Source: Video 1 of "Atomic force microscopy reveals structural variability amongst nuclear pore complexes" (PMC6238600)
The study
The authors use high-resolution atomic force microscopy (AFM) and fast force spectroscopy, in solution and without fixation or labels, to examine nuclear pore complexes (NPCs) in nuclear envelopes isolated by hand from Xenopus laevis oocytes and spread on glass.

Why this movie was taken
It follows one area of the cytoplasmic side of an envelope in import buffer at room temperature while reagents for nuclear import are added stepwise: Ran mix and energy mix (1x each), then human NTF2 (0.7 µM), then human importin-β (1 µM). Printed labels list what has been added. For each injection the tip was lifted about 500 nm and then brought back. Colour reports surface height, not fluorescence: dark is low, bright is high (bar from -20 to 110 nm). The ring shapes are NPC scaffolds. White asterisks were added by the authors to mark places of interest. Single panel; 47 frames; printed clock from 00:00:00 to 01:44:43, read as h:min:s. Scale bar 1 µm.

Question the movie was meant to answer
Does the appearance of individual NPCs, including their central lumens, differ between the conditions, and if so how?

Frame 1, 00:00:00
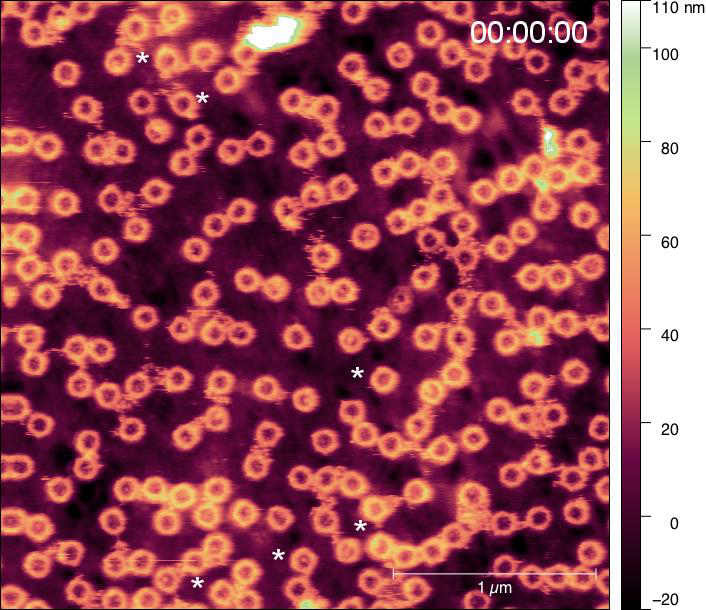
Nuclear pore complexes are the gates of the oocyte's nuclear envelope: eightfold-symmetric protein scaffolds that fuse the two membranes and surround a lumen filled with flexible, FG-repeat nucleoporins. In living cells this FG meshwork restricts large molecules, while importin-β crosses it with cargo by binding FG repeats. RanGTP releases that cargo in the nucleus, NTF2 returns RanGDP there, and the energy mix supports the nucleotide supply. The stepwise additions test whether Ran, NTF2 or importin-β changes the lumen or scaffold. With the envelope isolated, a normal nucleus-to-cytoplasm Ran gradient probably no longer exists, so this tests binding and rearrangement more than directed transport.

No reagent is listed yet, so this is the baseline. The pores are densely packed and well preserved, most standing as intact rings roughly 40–60 nm above the surrounding membrane. Most lumens dip below their rims, a few holding some raised material, which could be FG nucleoporins, residual receptors or trapped cargo; height alone cannot identify it. One pore is much lower and fainter than its neighbours, perhaps incomplete or damaged. Fuzzy, streaked material links some rings and is probably loosely attached, shifting under the tip. The pores therefore already vary before treatment, so each is best compared with itself.

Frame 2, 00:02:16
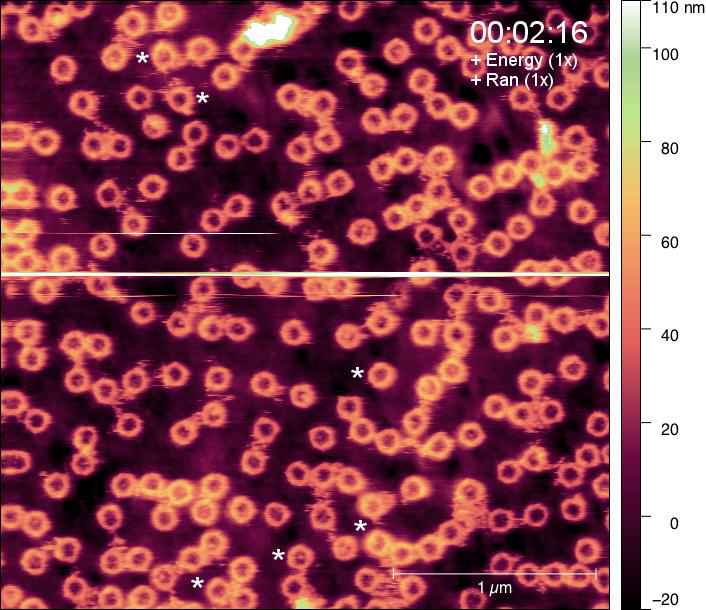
Ran and the energy mix have just been added, and the pore complexes show no clear response. The eightfold scaffolds keep their diameter, height and neighbours on both sides of the bright scan-wide line, which probably marks the tip lift for injection. Pores crossed by that line look cut off only because the scan was interrupted. Most lumens still dip below their rims, and the few that held raised material before, including one in the pore field near the upper asterisks, still do.

This is plausible biologically. Ran is small (about 25 kDa) and does not bind FG repeats strongly by itself. It can bind Ran-binding domains on the cytoplasmic filaments, and RanGTP could strip leftover importins from the lumen, but neither would necessarily change height measurably. Part of this scan precedes the injection, so Ran has had little time to act; an early lack of change does not exclude binding or slower receptor release.

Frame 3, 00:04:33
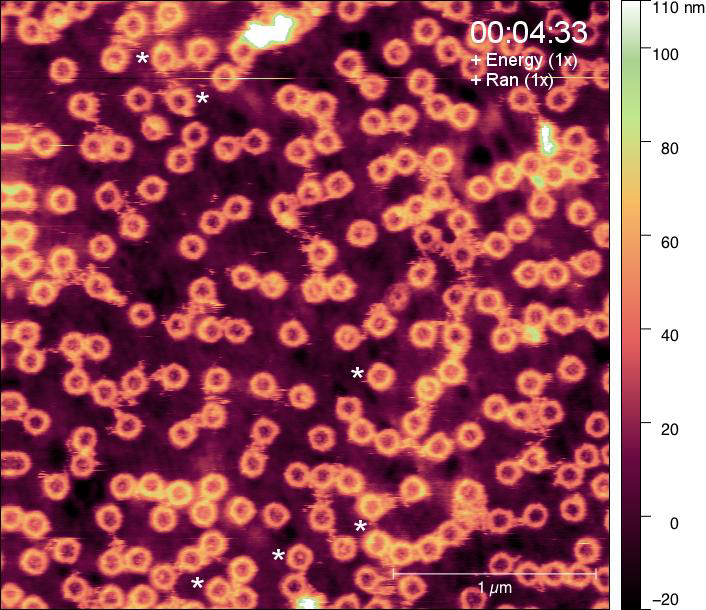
The pore complexes still show no clear response to Ran and the energy mix, and this is the first scan completed without an injection interrupting it. Pores cut off by the tip lift reappear as whole rings, so the scaffolds survived the addition. The unusually low, faint pore near the middle is still low, which fits a lasting local defect better than a passing conformation.

Most lumens remain below their rims, by about 24 nm as at baseline, and the asterisked pore near mid-field is one of these open pores. The few with raised centres, such as the one carrying an off-centre lump below the upper asterisks, keep them, so Ran and nucleotide have not visibly cleared this material within about two minutes. It may be cohesive FG domains, or receptor or cargo that Ran does not release quickly; height cannot separate these, or exclude Ran binding without a height change. Fuzzy strands between some rings have shifted while the rings stayed put, as expected of loosely tethered material moved by the tip, so this is not evidence of a Ran effect.

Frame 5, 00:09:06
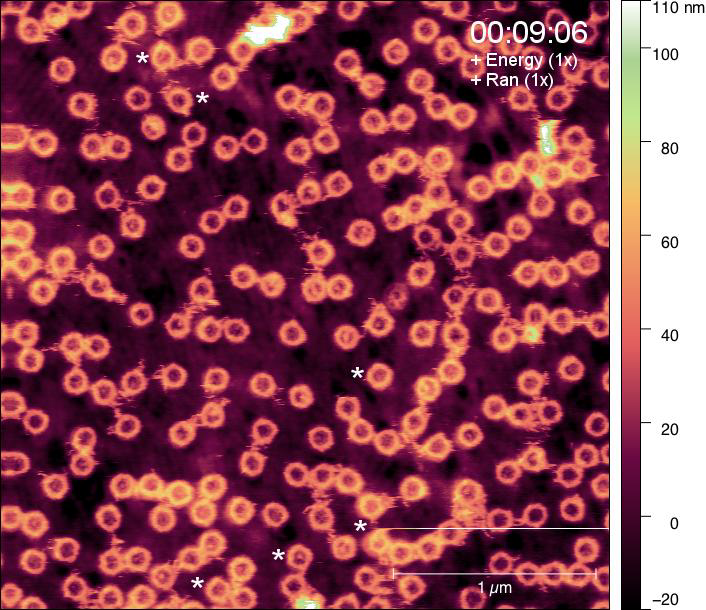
The pore complexes have now spent several more minutes with Ran and the energy mix without a consistent structural response. The eightfold scaffolds keep their positions and spacing, and the low, faint pore remains low, further supporting a lasting defect. Most lumens stay open, including that of the asterisked pore near mid-field, while the few with raised centres, such as the one below the upper asterisks, still hold material. If this is receptor or cargo, Ran is not clearing it on this timescale, perhaps because little RanGTP forms here or because the material is FG-repeat protein that Ran would not release.

Rims and membrane both read about 4–5 nm lower while lumen depth relative to the rims is unchanged, so the height baseline has moved rather than the pores opening. The fuzzy links persist with minor rearrangement. A bright line passes between the asterisked pores in the lower membrane, along the edge of one and truncating its neighbour. It probably marks a tip lift or a hard contact; whether it damaged either scaffold needs the next scans.

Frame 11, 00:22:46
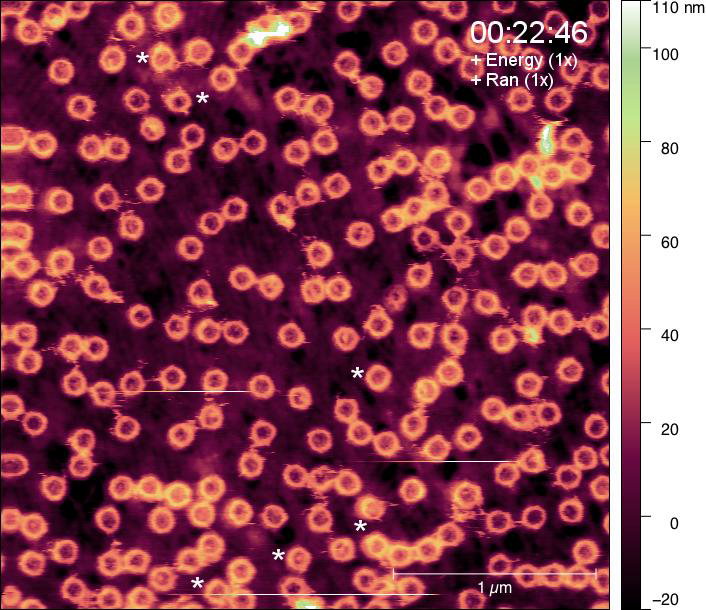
The pore complexes remain structurally stable in Ran and energy mix for over twenty minutes, with no shared opening, closing or change in ring diameter. The low, faint pore stays low, lumens remain about 23–24 nm below their rims, and most raised centres persist. If those centres are receptor or cargo, slow release is now a weaker explanation; stable FG material or too little RanGTP both remain possible.

The main changes are local. Tangled material around one pore in the lower membrane gradually thins, exposing a clearer ring, and some strands between neighbours shrink, probably swept away by the tip, although slow detachment in the buffer is possible. Conversely, a lower asterisked pore loses its clear lumen: its depth falls from about 20 to 9 nm in the first scan of this interval and it stays capped or smeared. The preceding scan's bright line ran along this pore's edge, so the tip probably pushed loose material over it or deformed its scaffold. In the same scan a pore beside a second lower asterisk becomes narrower and its lumen shallower, and stays so.

The label is unchanged and similar bright lines recur, so they look like tip disturbances rather than injections. The latest runs along the lower edge of the pore beside the lowest asterisk.

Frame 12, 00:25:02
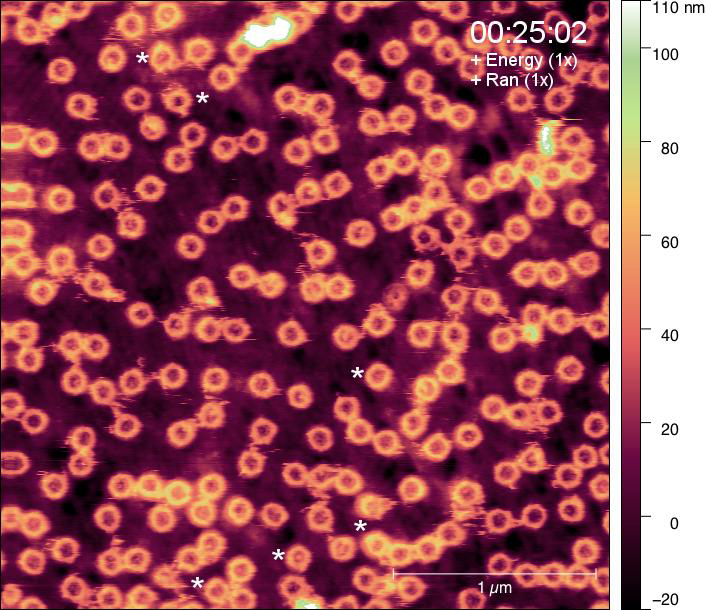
The pore complexes show no shared further response to Ran and the energy mix. After about 25 minutes the scaffolds keep their diameter and neighbours, the low, faint pore stays low, and most lumens remain recessed. Rims, lumens and membrane all read about 4–7 nm higher while lumen depth is unchanged, so the height baseline has shifted and the pores are not filling together.

One pore does change. The pore beside the lowest asterisk, until now a clear ring with a small raised centre, has lost part of its outline and become an irregular mound. The last scan's bright line ran along its lower edge, so the tip probably deformed or partly tore this scaffold, or dragged material over it; Ran would not single out one pore. The asterisked pore that lost its lumen earlier is also still poorly resolved, so such local changes last. The other rings crossed by that line are continuous again.

Strands between some rings flicker into new shapes without moving the scaffolds, as expected of flexible material loosely tethered to the envelope. The label is unchanged, so this extends the Ran-only reference for judging NTF2 and importin-β.

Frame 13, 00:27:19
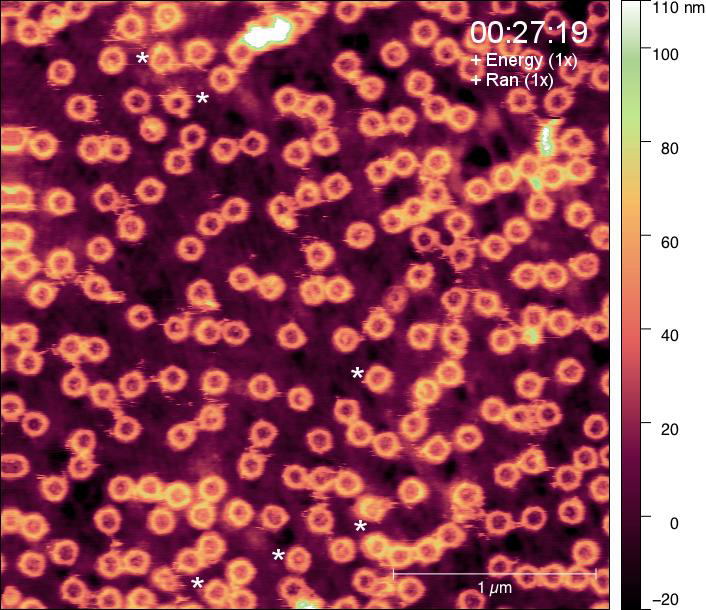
The pore complexes stay in the same individual states, with no visible new response to Ran and the energy mix. The scaffolds keep their diameter and neighbours, apart from a small common shift expected from drift. The low, faint pore remains low. The two altered asterisked pores in the lower membrane, one with an obscured lumen and one with a broken outline, have not recovered, so these local changes are not scan noise.

Differences between pores also persist. Several tightly clustered pores in the lower left membrane read about 8 nm higher at both rim and centre than their neighbours, but the membrane around them is higher by the same amount and their lumens are about as deep. The envelope is therefore probably lifted there, and the clustered pores need not hold more FG protein or receptor.

Only the links between rings clearly vary. One below a close pair thins, while others nearby persist or reshape, consistent with flexible tethers being moved by the tip rather than with Ran-driven remodelling.

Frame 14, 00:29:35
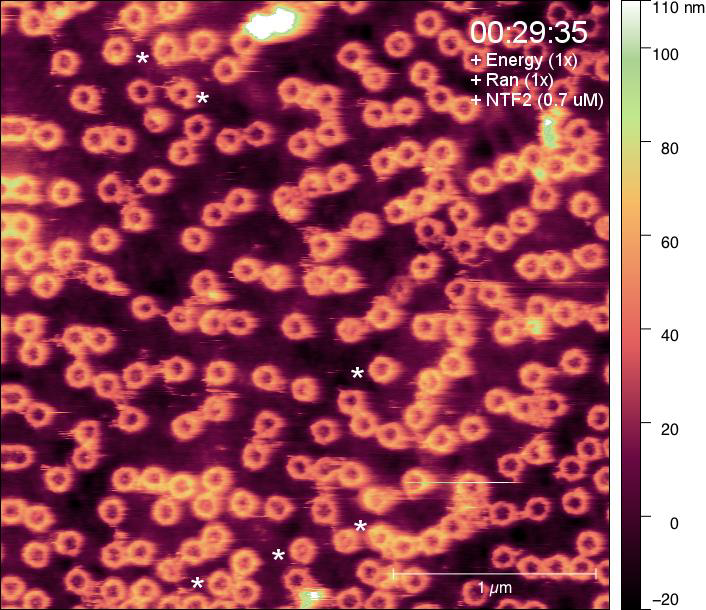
NTF2 has just been added, and the pore complexes show no clear response of their own. NTF2 is a small homodimer (about 30 kDa) that binds RanGDP and, weakly and briefly, FG repeats. It could therefore already be entering the lumens without raising them measurably, and the injection is too recent to rule out a slower effect.

The scaffolds keep their neighbours and arrangement, and the low, faint pore stays low. Many rims look broader and some lumens shallower, but the pores trail off toward the same side, so the tip is probably tracking their steep edges less well after the injection. NTF2 filling the lumens would not smear every ring in one direction. Individual differences persist: the open pores near the centre-right cluster remain recessed, and pores with raised centres keep them.

Fuzzy material has spread around a few mid-field rings, including one that already carried a lump. Loose tethers moved by the tip or buffer flow could explain this, so it cannot yet be credited to NTF2.

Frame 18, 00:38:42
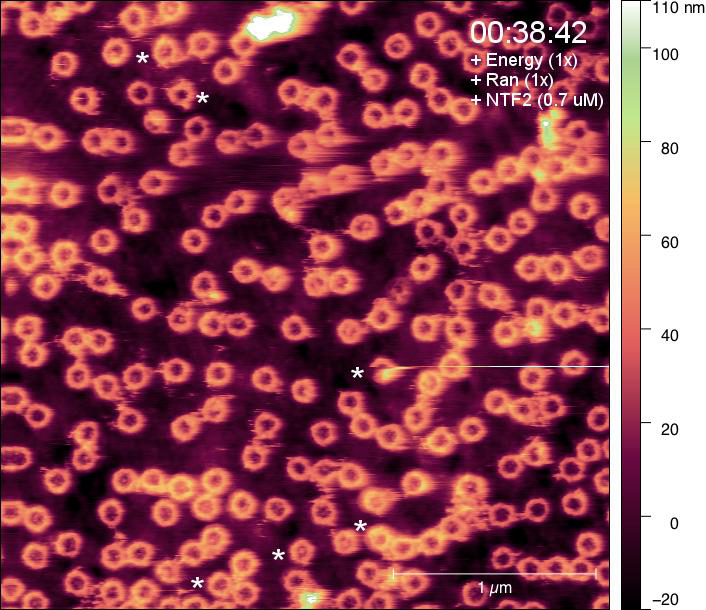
The pore complexes show no shared structural response after about nine minutes with NTF2. In other work NTF2 binds FG-repeat layers within the time it takes to arrive (PMC4874776) and below about 1 µM leaves their height essentially unchanged (PMC4336380), so unseen binding remains possible. The scaffolds keep their diameter and neighbours, and open lumens stay about 23 nm deep. The low, faint pore and the pores carrying raised lumps keep those states. Rims smear sideways across one band of the latest scan, while most pores on one side of it look crisper than before, which supports poor tip tracking over NTF2 filling.

One pore changes abruptly. The mid-field asterisked pore was an open ring, its lumen about 20 nm below the rim, through every earlier scan. In the latest scan its upper part is still ring-like, then a bright line cuts it and its lower part rises as a lump well above rim height. Something has been pushed, dropped or pulled into this lumen, or the scaffold has been deformed, at the moment of a tip disturbance. Trapped cargo, a loose strand or displaced FG protein are all possible. Because no other measured pore switches, NTF2 is an unlikely direct cause.

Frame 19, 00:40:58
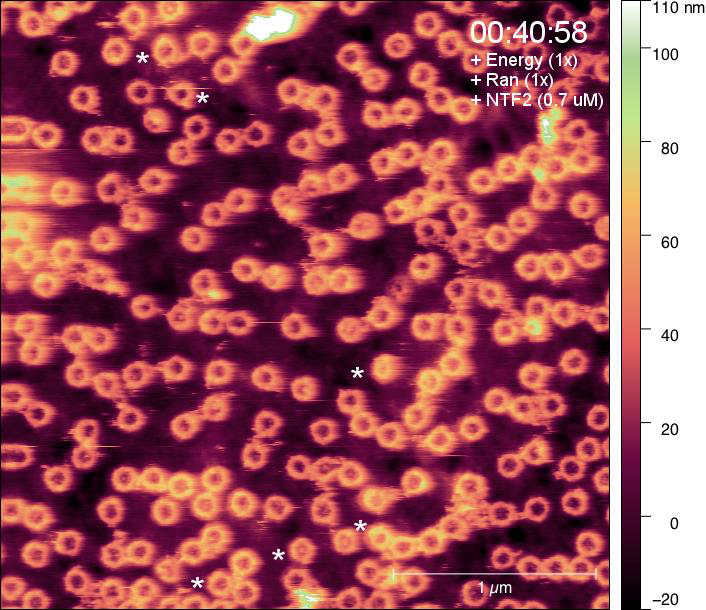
The pore complexes still show no shared response to NTF2 after another scan, about eleven minutes after its addition. The scaffolds keep their diameter and neighbours, recessed lumens away from the left edge stay open, and the low, faint pore stays low. The mid-field asterisked pore cut by the last bright line is scanned whole again, but its lumen has not reopened. Its centre now lies only about 4 nm below its rim, where it used to lie about 20 nm below, and the rim also reads higher. The lump seen last scan was therefore a lasting change in one pore rather than a stray scan line. Material lodged in the lumen or a scaffold pushed out of shape by the tip would both explain it.

Pores smeared together in the previous scan now separate into individual rings, confirming that the smear was poor tip tracking rather than fused or filled pores. At the left edge the opposite occurs: several pores read higher and lose their lumens. The sideways streaks and abrupt boundaries there favour tracking trouble, though a loosely attached patch of envelope lifting from the glass could contribute. NTF2 filling would not single out one edge. Fuzz between a few neighbouring rings reshapes slightly, as loose tethers have throughout.

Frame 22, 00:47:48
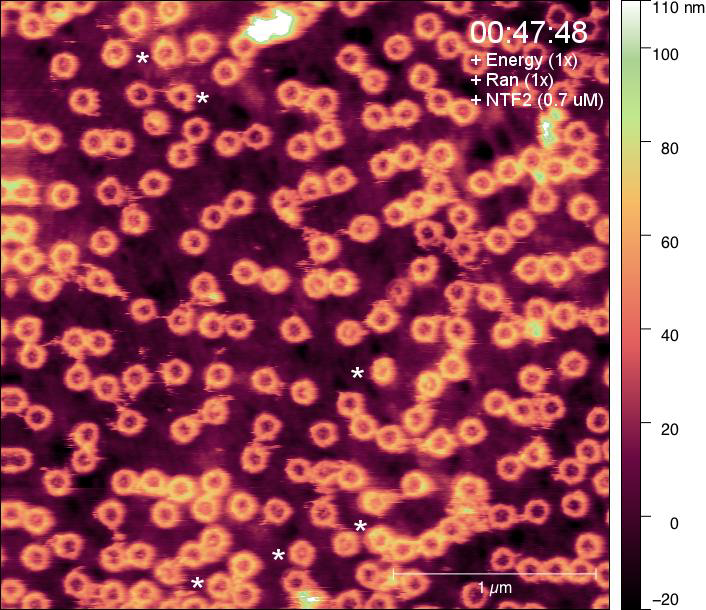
The pore complexes remain structurally unchanged as a population after about 18 minutes with NTF2, making a slow, shared effect on scaffold or lumen height less likely. Brief, weak NTF2 binding to FG repeats could still go unseen. As tip tracking improves over successive scans, the pores near the left edge separate into rings with recessed lumens again, so their apparent filling was mostly a tracking fault. A patch at that edge still reads high, so locally raised envelope or attached material may contribute.

Individual differences outlast the smearing. The mid-field asterisked pore keeps its newly raised centre, now 6–10 nm below the rim, and narrows into an oval while its neighbours stay round and open, so whatever entered or deformed it has settled in place. The low, faint pore again resolves as a shallow ring, as in the sharper early scans, suggesting a scaffold missing or having lost part of its cytoplasmic face rather than an empty site, though a pore sitting deeper would look similar.

Thin strands beside several left-hand pores stay in roughly the same places while their outlines flicker, as expected of filaments anchored to scaffolds or envelope but free to move.

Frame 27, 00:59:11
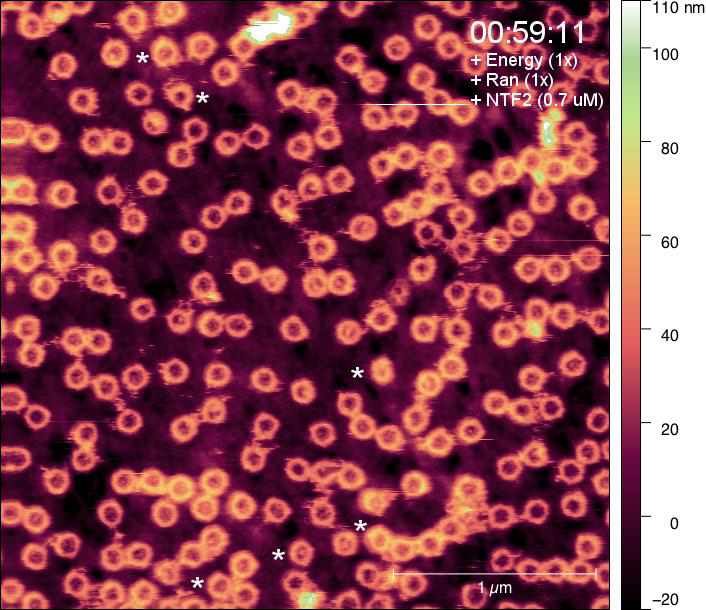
The pore complexes have settled into a steady state, with no shared structural response after about half an hour with NTF2. The scaffolds keep their diameter and neighbours, and pores keep their individual states: most lumens recessed, the mid-field asterisked pore raised at its centre, and the low, faint pore still a shallow ring. Even with Ran and nucleotide present, NTF2 has not visibly emptied or filled the lumens, although fast, weak exchange with FG repeats would leave no trace at over two minutes per scan.

In the last scan, rims look slightly thinner and lumens deeper, but the membrane between pores darkens too, so a tip or height-baseline change is likelier than opening.

The strands between several left-hand pores flicker yet keep the same attachment sites, strengthening the case for anchored filaments over drifting debris; their identity remains unknown. This stable stretch gives a good reference for importin-β, which binds FG repeats far more strongly.

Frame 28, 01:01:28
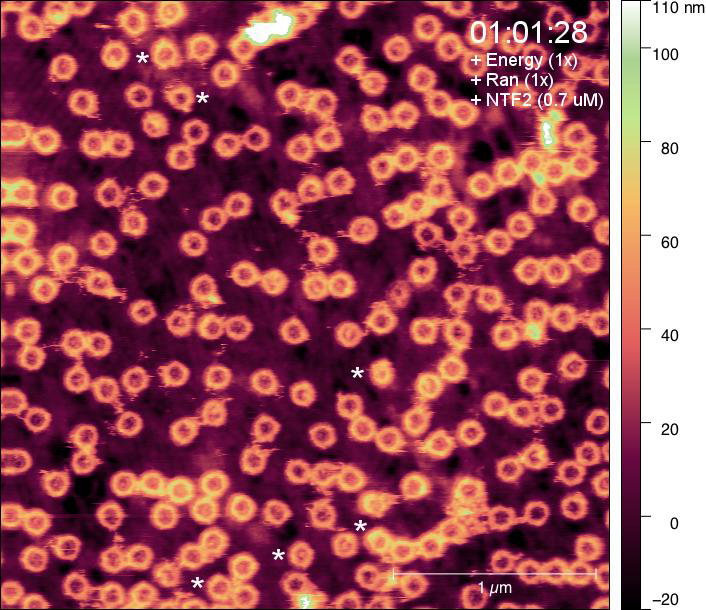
The pore complexes stay in their steady state after about half an hour with NTF2, with no shared change in scaffold or lumen. Most lumens remain recessed, the mid-field asterisked pore keeps its raised centre, the lower asterisked pore is still poorly resolved, and the low, faint pore stays shallow. Rims and membrane both read slightly higher again, so last scan's apparent deepening was not a lasting opening of the pores, which fits a tip or height-baseline change.

The strands still flicker around fixed attachment sites: one between two stacked left-hand pores looks fuller, while the thread joining a nearby pair persists. A faint, diffuse rise in the membrane above the crowded lower-left pores is a little clearer, perhaps envelope sitting slightly off the glass or soft material beneath it, but it does not alter the adjacent rings. The pores' individual differences are therefore stable enough to make any importin-β effect recognisable.

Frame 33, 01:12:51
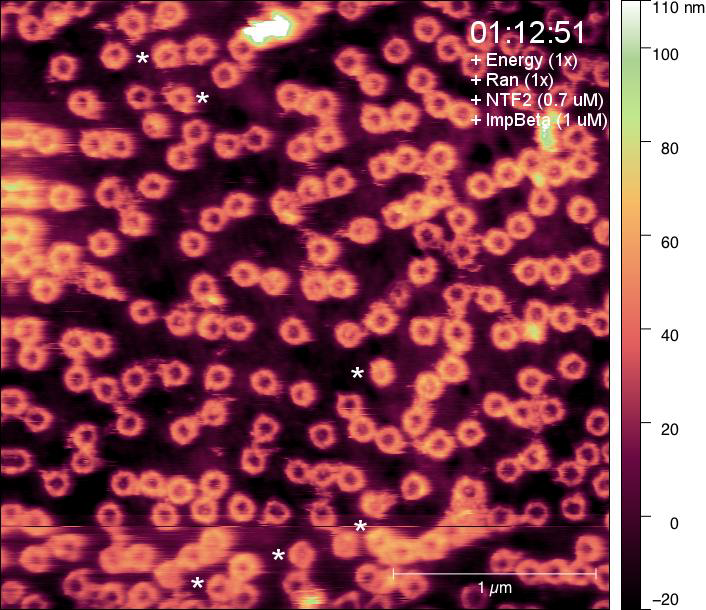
Importin-β has just been added, and the pore complexes keep open lumens but may be starting to respond. Up to the injection they held steady for another nine minutes or so in NTF2, lumens about 23–24 nm deep, so the reference is sound. Importin-β is the strongest test so far: it is about 97 kDa and has several FG-binding sites, and in other work micromolar concentrations accumulate in and extend FG-repeat layers that NTF2 compacts (PMC4336380). Any RanGTP present would oppose its binding.

In this scan the scaffolds keep their positions, and the mid-field asterisked pore keeps its raised centre. Rims and membrane both read lower, partly a height-baseline shift, but the median lumen is also shallower, about 19 nm below its rim. Below the abrupt line crossing the lower pores, and at the left edge, rings smear sideways and lumens vanish, as after NTF2, so poor tracking is likelier than filling there. Elsewhere lumens are about 20 nm deep in the lower and middle membrane and about 16 nm at the top. If, as the drift suggests, this scan ran from the bottom upward, the later pores are the shallower ones, as early receptor binding would predict. Slight blurring could do the same, so the change is provisional.

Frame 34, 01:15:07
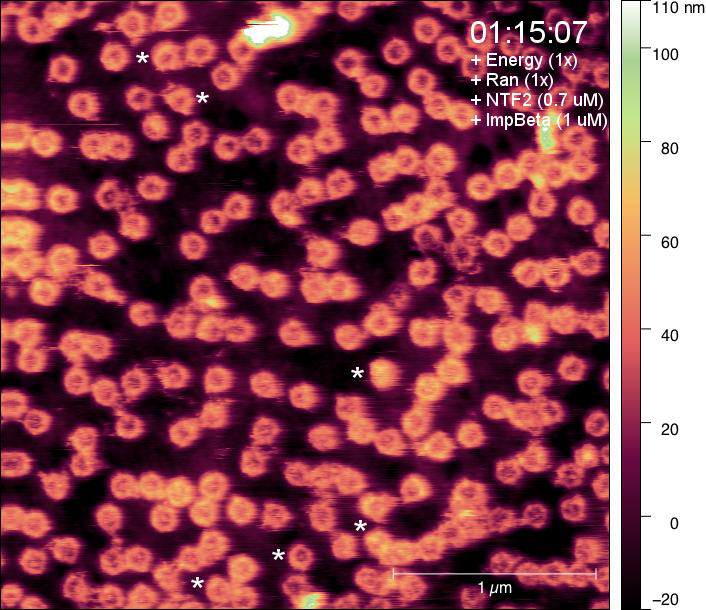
The pore complexes now show the first widespread change in their lumens, as expected if importin-β is entering and binding the FG repeats. The median lumen has gone from about 19 to 9 nm below its rim in one scan, while the membrane between pores stays low, so a simple height-baseline shift does not explain it. Importin-β's several FG-binding sites could let it accumulate in the meshwork, adding mass or making it stiffer under the tip. The mid-field asterisked pore, its lumen already occupied since the disturbance under NTF2, now looks capped.

The filling follows a clear order: lumens are still about 14 nm deep at the top of the membrane and about 6 nm deep lower down, with no consistent left-to-right trend. If this scan ran downward, as the drift suggests, this is filling in progress recorded line by line, continuing the slight shallowing of the last scan. Supply and mixing of receptor probably set this pace of minutes, because in other work receptors bind FG films about as fast as they arrive (PMC4874776).

The scaffolds keep their positions, and pores smeared together in the last scan separate again, so the shallower lumens are not just that tracking fault. Rims also look broader, however, so a blunter or importin-coated tip could contribute; persistence with sharp rims would favour real filling.

